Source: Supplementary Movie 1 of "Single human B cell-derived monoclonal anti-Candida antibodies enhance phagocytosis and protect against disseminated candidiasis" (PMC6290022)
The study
The authors cloned antibody genes from single B cells of people who had recovered from Candida infections, made the antibodies as human IgG1, and tested what they bind and how they affect the encounter between fungus and immune cells.

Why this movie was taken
It is one of a set in which live fungal cells are treated beforehand with one antibody, a control IgG1 or saline, then added to macrophages. Here live wild-type C. albicans yeast cells were pre-incubated with AB119, an antibody obtained by screening against whole C. albicans preparations. The macrophages are the mouse line J774.1, stained with LysoTracker Red (an acidic-compartment dye, shown magenta). The yeast were stained with FITC before the experiment (green). About three fungal cells were added per macrophage. Single panel, fluorescence over a transmitted-light image, spinning disk confocal microscope, 37 °C. Images were taken every 1 min; the movie covers the first 60 min. The printed clock is hard to read. Scale bar 13 µm.

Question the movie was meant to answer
How do macrophages and AB119-treated C. albicans cells behave towards each other over the first hour?

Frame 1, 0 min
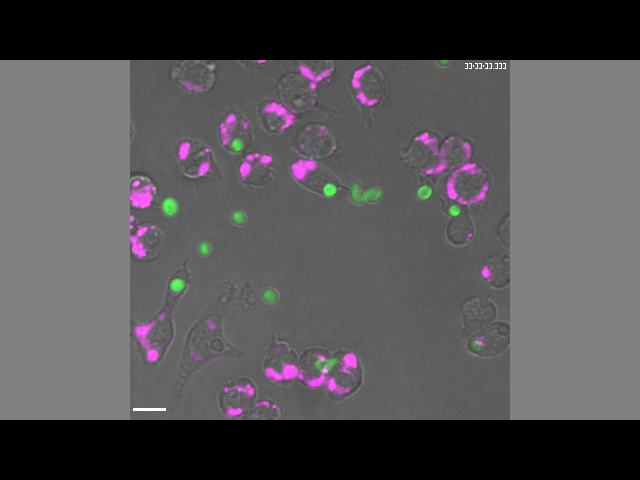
Macrophages of the J774.1 line are meeting live *C. albicans* yeast that carry AB119 if the antibody has bound their surface. Macrophages can recognise the fungal wall directly, through lectin receptors such as Dectin-1, while the Fc tail of a bound human IgG1 can also engage mouse Fcγ receptors. Either route drives actin-based engulfment into a phagosome, which normally then fuses with lysosomes and acidifies. *Candida* can resist by switching from yeast to hyphae, which stretch and may rupture the phagosome. The movie tests how quickly the macrophages find, engulf and process these yeast; AB119's own contribution needs the control movies.

The encounter has already begun. Several yeast lie within macrophage outlines, including one at the end of an elongated cell and one in a narrow extension, so they are probably engulfed, although a single optical view cannot exclude attachment. Others touch macrophages or lie free between them. The fungi are still rounded or budding, with no hyphae evident. LysoTracker marks acidic compartments, mostly in large clusters to one side or around the cell edge, and no clear acidic rim surrounds the apparently internal yeast, consistent with recent uptake. Many macrophages are rounded and hold no visible yeast, leaving capacity for more.

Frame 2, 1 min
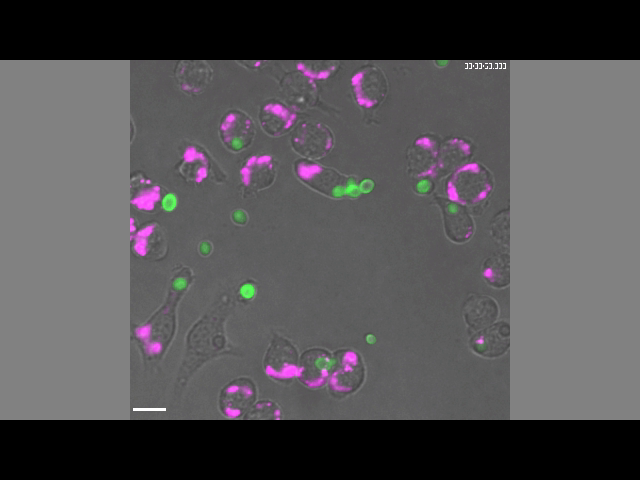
Macrophages are now capturing nearby yeast by reaching for them, and contact seems to lead to rapid pulling. The spread macrophage whose ruffled leading edge pointed at a lone yeast now holds that yeast at its tip, several micrometres closer to the cell body, with membrane folds around it. Actin-driven protrusion followed by retraction after receptor binding would explain this. Its brighter FITC probably reflects a shift in focal position.

The elongated macrophage has extended along its thin process to the budding group, which now sits at its front with the first yeast. On the other side of the field, a rounded macrophage has stretched around the yeast it was touching, which now appears inside.

Two isolated yeast have barely moved, so bulk flow is an unlikely cause of the captures. LysoTracker-positive compartments shift within several macrophages, but none forms a clear rim around a yeast, so uptake is running ahead of any visible acidification.

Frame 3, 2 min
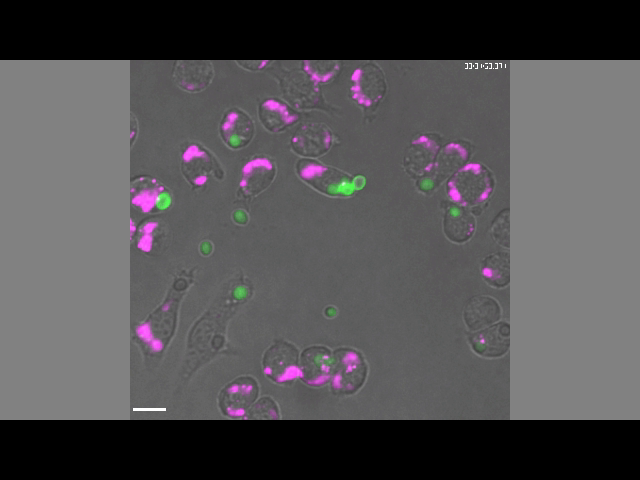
Macrophages are completing several captures, and one phagosome may already be acidifying. At the tip of the lower-left macrophage, a yeast that was FITC-bright a minute ago has become a dark ring, still sharp and still inside. FITC is quenched by acid, so a rapid pH drop after the phagosome sealed could explain this. The case is not secure: two free yeast have lost about a third to two-fifths of their own FITC since 0 min, so bleaching or a focus change is dimming the field, although more gradually than this one-minute fall to background. LysoTracker still forms no rim.

The spread macrophage has wrapped its tip around its yeast. The macrophage at the left edge has drawn its yeast inside, against its LysoTracker-positive cluster, probably bringing the phagosome close to lysosomes. The elongated macrophage has shortened, pulling in most of its budding group but leaving one cell protruding. Another macrophage now extends ruffles to a stationary free yeast.

One unattached yeast appears to have moved about 19 µm, probably by drifting, so chance encounters may add to active reaching.

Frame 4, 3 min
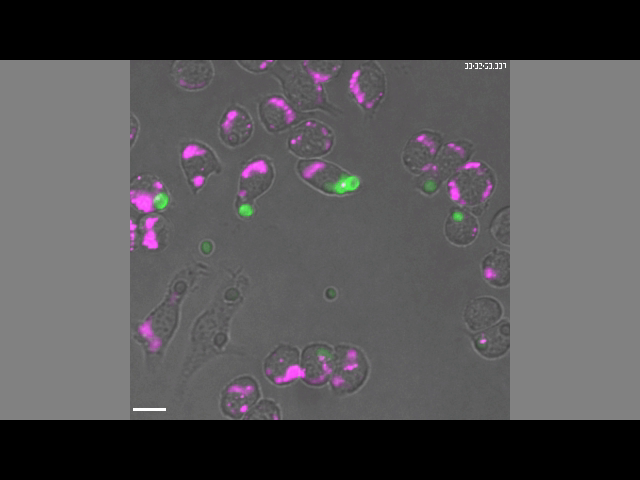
Macrophages are completing more captures, and two further phagosomes may have acidified within a minute or two of uptake. The yeast at the spread macrophage's tip, which it was wrapping at 2 min, has almost lost its FITC signal, and so has the yeast inside a rounded macrophage near the top. Both remain as sharp dark rings. Acid quenching, probably through proton pumping by V-ATPase, would fit losses this abrupt. However, unattached yeast are fading as well: one has lost about 60% of its FITC since 0 min, and a drifting one lost more than half in the last minute while staying a sharp dark ring. A change of height or bleaching must therefore contribute. A small LysoTracker spot touches the rounded cell's yeast, but neither phagosome has a full rim.

Capture continues. The macrophage that was ruffling toward a free yeast now holds it in a narrow, cup-like extension, a few micrometres closer to its body. The elongated macrophage has drawn its protruding yeast into its front, nearly finishing that multi-cell meal. These yeast remain bright, consistent with phagosomes still open or newly closed. One unattached yeast drifts about 7 µm, while another stays put.

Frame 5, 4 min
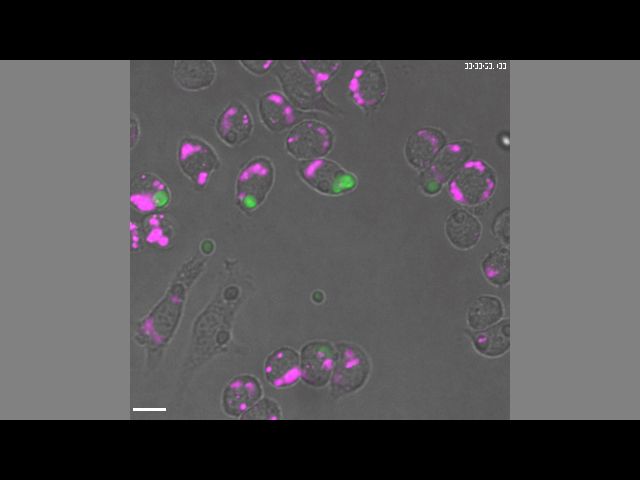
Macrophages are internalising captured yeast and seeking more, while phagosomes within one cell may be maturing on separate schedules. The macrophage with the cup-like extension has retracted it within a minute and rounded up, drawing its still FITC-bright yeast into the body beside a small LysoTracker-positive compartment. Actomyosin contraction probably pulls the cargo in.

In the elongated macrophage, a dark ring has appeared beside yeast that remain bright. If this is one of its recent captures, each phagosome may seal and acidify independently, though a yeast moving into focus could look similar. A right-hand rounded macrophage's yeast also loses its FITC within the minute, leaving a faint ring in the same place. The drifting free yeast barely changes in FITC over that minute, so general fading does not explain this drop, while acidification or a small shift in height could. The spread macrophage's yeast also stay dark and sharp; LysoTracker rims are still absent.

The lower-left macrophage, already holding a dark yeast, has extended its front several micrometres to touch a stationary free yeast. One meal has not stopped its search, and local cues from the yeast may guide it.

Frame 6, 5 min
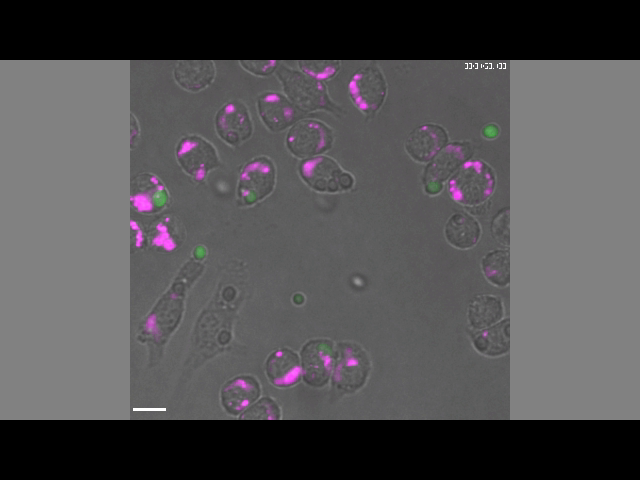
The elongated macrophage has probably enclosed its whole multi-cell meal, and these phagosomes may have acidified. The yeast at its front were the brightest in the field a minute ago and have all lost their FITC signal, yet they remain as sharp dark rings. The drifting free yeast kept its FITC over the same minute, so general fading does not explain the drop. The sharp rings do not settle it, because free yeast also look sharp and dark when dim in FITC; acid quenching and a small move out of the fluorescence slice both remain possible. The cells may share one phagosome or have closed at about the same time.

The macrophage that pulled in its cup-held yeast shows a partial version: FITC has dimmed beside a LysoTracker-positive compartment, consistent with a pH drop in progress. In the rounded macrophage whose yeast darkened at 3 min, LysoTracker now forms a small arc over one side of the yeast, suggesting that lysosomes are beginning to dock or fuse.

The lower-left macrophage has retracted its process, with its newly touched yeast following by about 4 µm. That yeast still fluoresces at the tip, so it is attached but not evidently engulfed.

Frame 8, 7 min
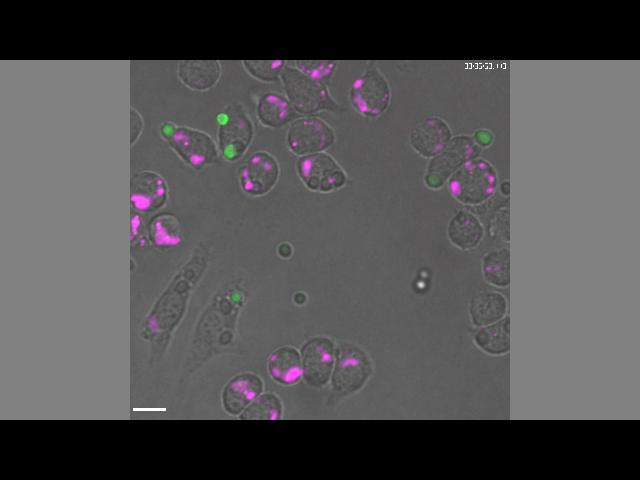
Uptake and phagosome maturation are continuing together, and cells that already carry yeast keep capturing more. The lower-left macrophage drew its tip-held yeast inside by 6 min, already dimmer, and by 7 min it is a faint dark ring near the first. The left-edge macrophage's yeast lost its FITC within one minute, consistent with abrupt acidification. In the macrophage with the formerly cup-held yeast, a bright LysoTracker-positive compartment abuts the now-dark yeast, and a smaller spot touches the multi-yeast cargo, suggesting lysosome docking without full rims.

New yeast, probably settling into the focal plane, are caught quickly. The rounded macrophage with the earlier LysoTracker arc has stretched and carries two bright yeast; its neighbour reaches toward another. The spread macrophage holds a new yeast in its ruffles, and a right-hand macrophage has reached a previously free one.

Two unattached yeast have also dimmed, so bleaching or focus contributes to FITC loss. LysoTracker-positive area across the field has also halved since 0 min, and the flat lower-left macrophage has lost nearly all its signal while a round left-edge cell has kept its own. Missing rims are therefore weak evidence that acidification is slow.

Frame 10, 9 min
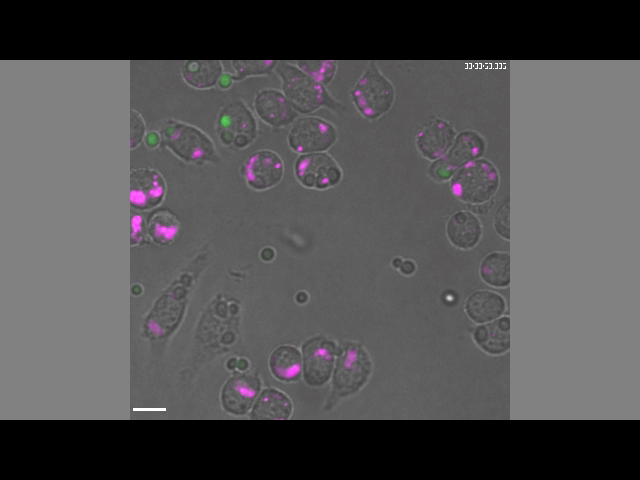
Macrophages are finishing the captures seen at 7 min while more yeast arrive. The spread macrophage has pulled in its newest yeast, whose FITC vanished within a minute, leaving a sharp ring beside an older one, with a third deeper in the cell; its ruffled front has smoothed.

In the macrophage carrying two yeast, the lower one dimmed first, while the upper moved from the edge to the interior and stayed bright longer, consistent with separate phagosome schedules. Its neighbour has drawn in its tip-held yeast, which faded, and another yeast has settled beside that tip. This newcomer went from almost unlabelled to bright as it came into focus, confirming that FITC alone cannot report pH.

The stretched right-hand macrophage has contracted, pulling its lower, dimmer yeast toward itself. A yeast pair now lies beside a lower macrophage. No hyphae are evident. No LysoTracker rim closes around a yeast either, but LysoTracker-positive area is now less than half of what it was at 0 min, so thin rims could go undetected and the lag between uptake and lysosome arrival cannot be judged.

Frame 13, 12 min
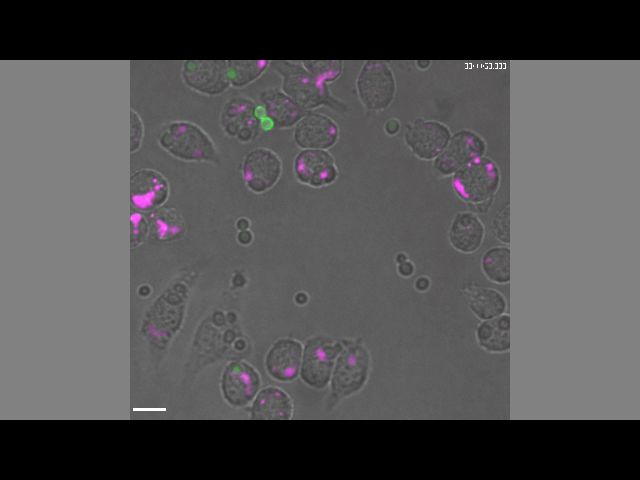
Macrophages are actively reeling in yeast that settle near them, and some now compete for the same prey. A free yeast moved about 11 µm in one minute to the ruffled tip of the spread macrophage's thin process, then became wrapped and lost its FITC. A yeast pair nearby stayed put, so pulling by the process is more likely than flow. The pair beside the lower macrophage has separated: one cell is inside that macrophage, still fluorescent, and the other, now dim, lies against the spread macrophage.

The stretched macrophage at the upper left drew in its waiting yeast within a minute, leaving a dark ring by 12 min. In the macrophage carrying two yeast, the upper one faded over three minutes beside a LysoTracker-positive compartment, consistent with gradual acidification, and a bright new pair now sits between it and its neighbour. Two right-hand macrophages extend ruffles or a broad front toward newly settled yeast, perhaps sensing them. No hyphae or full LysoTracker rims are evident.

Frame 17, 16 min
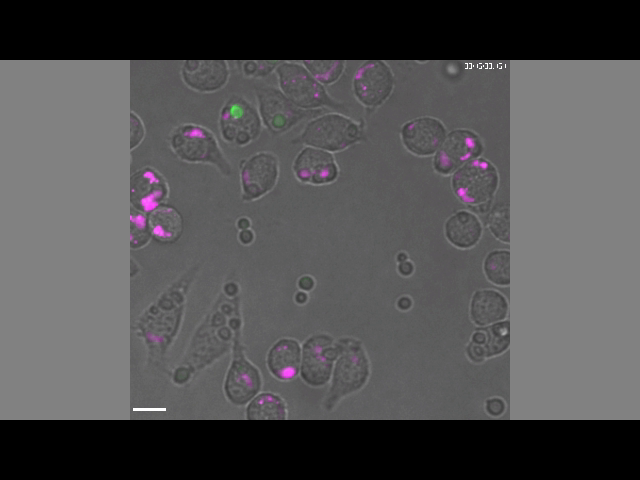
Macrophages are dividing a shared catch and processing each share on its own schedule. The bright yeast pair between two neighbours split at 13 min, and each macrophage had one cell by 14 min. The right-hand cell's yeast faded steadily to 16 min, while its former partner stayed bright beside a LysoTracker-positive compartment, so their phagosomes probably differ in sealing or acidification, although focus could contribute.

Elsewhere, a macrophage below this pair reached a nearly stationary free yeast at 15 min, and by 16 min enclosed it in its stretched tip as a dark ring. The lower-left macrophage appears to have taken in the yeast beside it by 15 min, adding to several older meals, and a lower-right cell has bulged around a new arrival.

Reaching can also fail: one right-hand macrophage threw out a thin process, then rounded up by 14 min without its nearest yeast, which drifted away. This weakens my suggestion that such extensions reflect sensing. No hyphae or full LysoTracker rims are evident.

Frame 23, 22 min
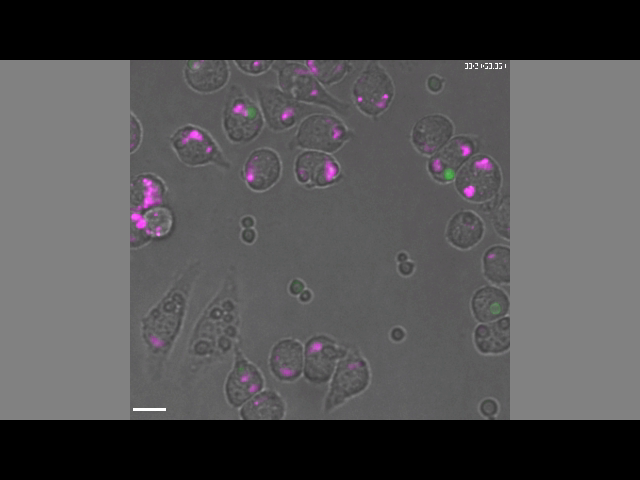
Macrophages are shifting from capture toward processing, as most nearby prey are already inside and lysosomes increasingly meet the cargo. The spread macrophage has gathered yeast from both ends into its body, probably by motor transport and cell contraction. In the right-hand cell of the pair that shared a catch, a LysoTracker-positive compartment approached the darkened yeast from 19 min and now sits against it. A rounded macrophage below carries a broad LysoTracker crescent beside a dark yeast. These contacts fit progressive docking or fusion after acidification, but none forms a closed rim. The other half of the shared catch stayed fluorescent for several minutes, then dimmed as a LysoTracker cluster moved against it, supporting separate schedules.

Uptake still continues: a bright yeast reached the upper-right cluster at 19 min and now lies within a macrophage's edge, while a right-edge cell holds one that has dimmed since 20 min. Central yeast remain uncaptured, with no macrophage adjacent, and none has visible hyphae.

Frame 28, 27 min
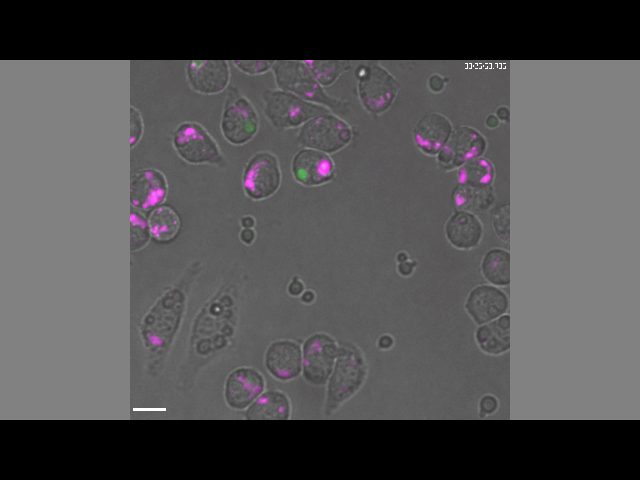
While engulfed yeast are processed, the uncaptured fungi appear to be starting to grow. Several free yeast, including members of the central pairs, now carry small pointed projections that were absent or less distinct at 22 min. These are probably early germ tubes, the first step toward hyphae, although new buds could look the same at this size. No comparable outgrowth is evident inside macrophages.

Acidic compartments now appear to have fused with one phagosome. The LysoTracker crescent seen at 22 min fills in over its yeast and by 25 min is one bright body of about 5 by 7 µm, roughly yeast-sized and labelled on all sides. In the same cell another yeast lights up in FITC within a minute, and elsewhere an internal yeast fades by 24–25 min and recovers. Focus is the likeliest cause, though phagosomal pH could rise through leakage.

In the right-hand cluster, a large rounded macrophage elongates from 24 min, pinches by 26 min and becomes two smaller cells, each inheriting some LysoTracker-positive compartments. This looks like cytokinesis. It holds no visible yeast; in other work about a third of J774.1 divisions failed in cultures with live C. albicans, mainly through hyphae inside the cell [PMC3430961]. Its upper neighbour's edge-held yeast lost FITC by 25 min.

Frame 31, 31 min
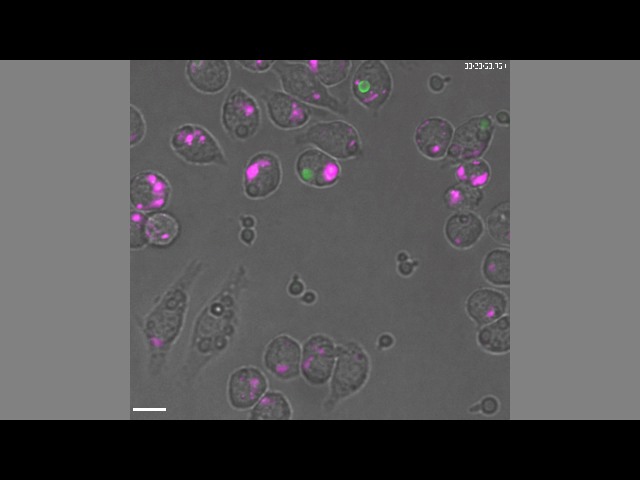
Macrophages are still catching late arrivals while the uncaptured fungi commit further to polarised growth. In the right-hand cluster, one of two neighbouring free yeast meets the upper macrophage's edge at 28 min; the macrophage then stretches around it, and by 31 min it appears inside, dimmer, while its companion remains outside. Dimming could reflect acidification or focus. The top macrophage draws in a refractile yeast from its margin over the same minutes. This yeast becomes a sharp fluorescent ring as it reaches the focal plane, so brightening here probably tracks position more than pH.

Phagosomes still differ: one yeast loses FITC by 28 min but stays a clear dark ring, fitting acid quenching, while another remains fluorescent opposite its macrophage's LysoTracker cluster, perhaps not yet fused with it.

A free yeast at the lower right now bears a thin projection roughly 5 µm long, although rotation may have helped expose it. This favours germ tubes over buds. No internal yeast shows comparable outgrowth.

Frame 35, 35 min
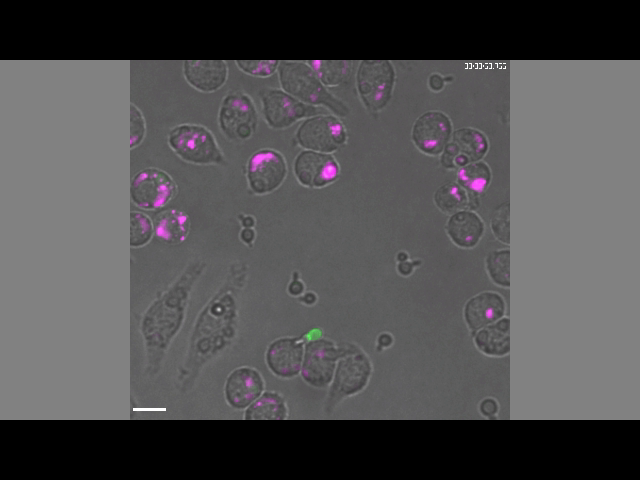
Macrophages keep processing their cargo while a few fungi still arrive. In the right-hand cluster, LysoTracker enters the phagosome around a dark yeast at the upper macrophage's lower margin. The yeast carried almost none at 34 min and is overlaid across most of its outline by 35 min, suggesting that acidic compartments are fusing with it. The central macrophage's yeast fades over about three minutes and loses visible FITC by 35 min, while the main LysoTracker body stays on the opposite side. That fits slow acidification, but drift out of focus is possible. In contrast, the upper macrophage's bright ring vanishes between 32 and 33 min.

A strongly fluorescent, elongated fungus reaches the lower trio by 35 min, with a thin process beside it; contact looks likely, uptake is not yet evident. Long-resident free fungi are dark, so FITC can be lost outside phagosomes, through bleaching or settling out of the imaged slice. The late-caught yeast's companion apparently drifted away.

Several free yeast keep short projections, some slightly more distinct. The lower-right yeast's projection swings out of view by 33 min, so its growth cannot be followed.

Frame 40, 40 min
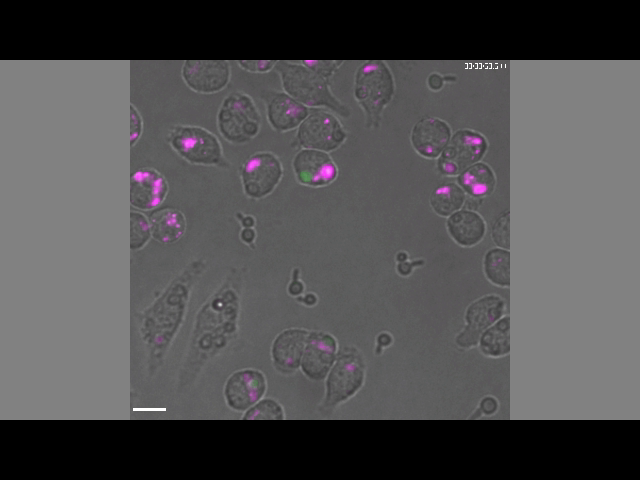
Macrophages are now engulfing fungus that has begun to elongate, while the free cells grow further beyond their reach. The elongated fungus touching the lower trio lies flat across two macrophages at 37 min, is being covered by membrane at 38 min and is enclosed by 39–40 min, with faint FITC beside LysoTracker in the right-hand member of the pair. It had already lost most FITC at 36 min while still outside, so that drop was not phagosomal acidification.

Several free yeast now carry longer, parallel-sided projections, favouring germ tubes over buds. The lower-right yeast's returns at about 6 µm, supporting rotation as the reason it vanished. No internal yeast shows a comparable tube.

The central macrophage's yeast regains FITC at 36 min, dips at 38 and brightens again, so my slow-acidification reading was probably wrong. A LysoTracker-positive lobe now extends to it. In the right-hand cluster, LysoTracker surrounds the marked yeast on all sides by 37 min, a complete rim, and has roughly doubled in brightness by 40 min, filling its outline. This is the movie's clearest view so far of an acidic phagosome forming around one yeast.

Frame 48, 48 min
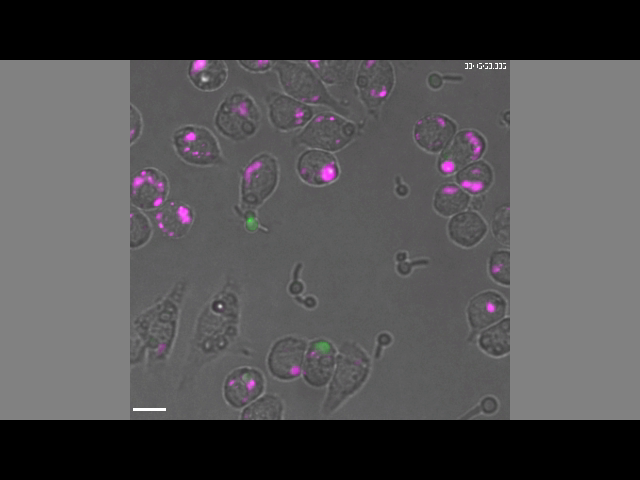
The macrophages can still hunt fungi that have begun filamentation. The macrophage above the central-left budding pair elongates from 45 min, touches it with a process by 47 min and pulls it about 4–5 µm closer by 48 min, both members still bearing germ tubes. Other free fungi stay put, so traction is likelier than flow. One captured cell, near background FITC for many minutes, becomes bright while still outside. Its dye was therefore not bleached away; lifting into the imaged slice is likely, so darkness in other resting fungi may also reflect height. The lower-left macrophage meanwhile takes another arriving yeast into its rear by 44–45 min.

Free germ tubes keep lengthening: the upper-right yeast's tube grows from roughly 5 to 8 µm since 40 min, about 0.3 µm per minute. Internal yeast still show no comparable tube.

In the right-hand cluster, LysoTracker on the persistently marked yeast becomes a solid bright body by 42 min, supporting lysosomal delivery. The central macrophage's yeast loses FITC by 44 min as faint LysoTracker appears there, consistent with acidification, although it fades again. The lower trio's enclosed fungus instead brightens in FITC, perhaps through focus.

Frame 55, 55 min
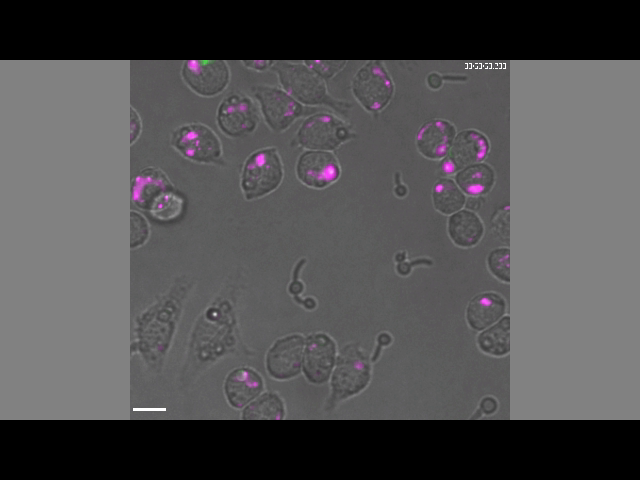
The macrophages can fully engulf yeast that have already germinated. The cell that reeled in the budding pair wraps it at 49 min, has most of it inside by 50 min and is compact by 51 min, with a small bright point still at its tip, possibly a germ tube. Almost all FITC is gone by 52 min while dark rings remain, consistent with acidification soon after closure or with the cargo sinking below the imaged slice; LysoTracker still lies mainly at the opposite end. The swallowed tubes can no longer be traced, so whether they keep growing is unknown.

In the right-hand cluster, a second phagosome becomes acidic: LysoTracker appears around a yeast in the upper-left cell at 50 min, surrounds it by about 52–53 min and has brightened several-fold by 55 min.

A left-hand macrophage turns small, granular and refractile and loses most LysoTracker signal from 53 min, overlapping its neighbour by 55 min. It did the same near 25 and 44–45 min and recovered, so it is probably climbing out of focus rather than dying.

The central macrophage's yeast flashes FITC at 54 min only, so focus probably caused the fading I read as acidification at 44 min. Free germ tubes lengthen by about 2 µm; the one beside the trio now reaches its edge.

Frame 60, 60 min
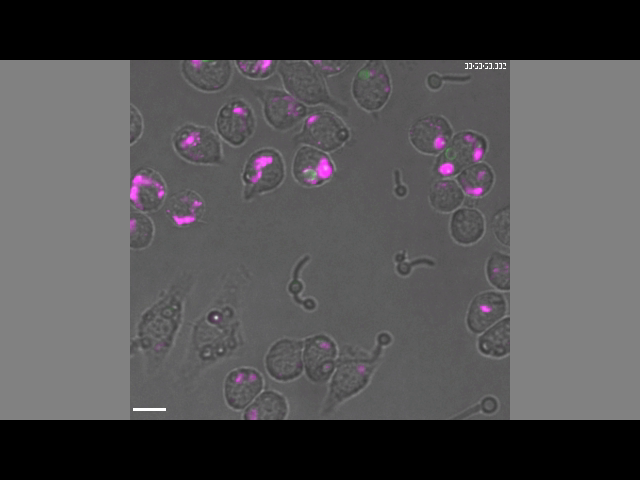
By the end of the hour, macrophages hold most of the fungus they could reach and are still taking on filaments. The right-hand cell of the lower trio now extends membrane along the germ tube that had reached its edge, up toward the yeast body. The yeast has barely moved, so the macrophage is probably wrapping the tube from its tip rather than reeling the fungus in; closure is not evident. In other work J774.1 cells took in filaments from either end, slightly more slowly from the hyphal end [PMC3305454].

Untouched germ tubes mostly lengthen by another 1–2 µm. No filament visibly pierces a macrophage. In the cell that swallowed the germinated pair, LysoTracker spreads from its far cluster from 56 min and by 59–60 min abuts a yeast, suggesting that acidic compartments are moving to the cargo. The second LysoTracker-ringed yeast in the right-hand cluster has become a bright body.

The left-hand macrophage slides off its neighbour, flattens and regains a strong LysoTracker cluster by 59 min, as expected if it had climbed out of focus.

The central macrophage's yeast flickers in FITC beside a persistent LysoTracker body, so its phagosomal pH remains unresolved. AB119's contribution still needs the control movies.

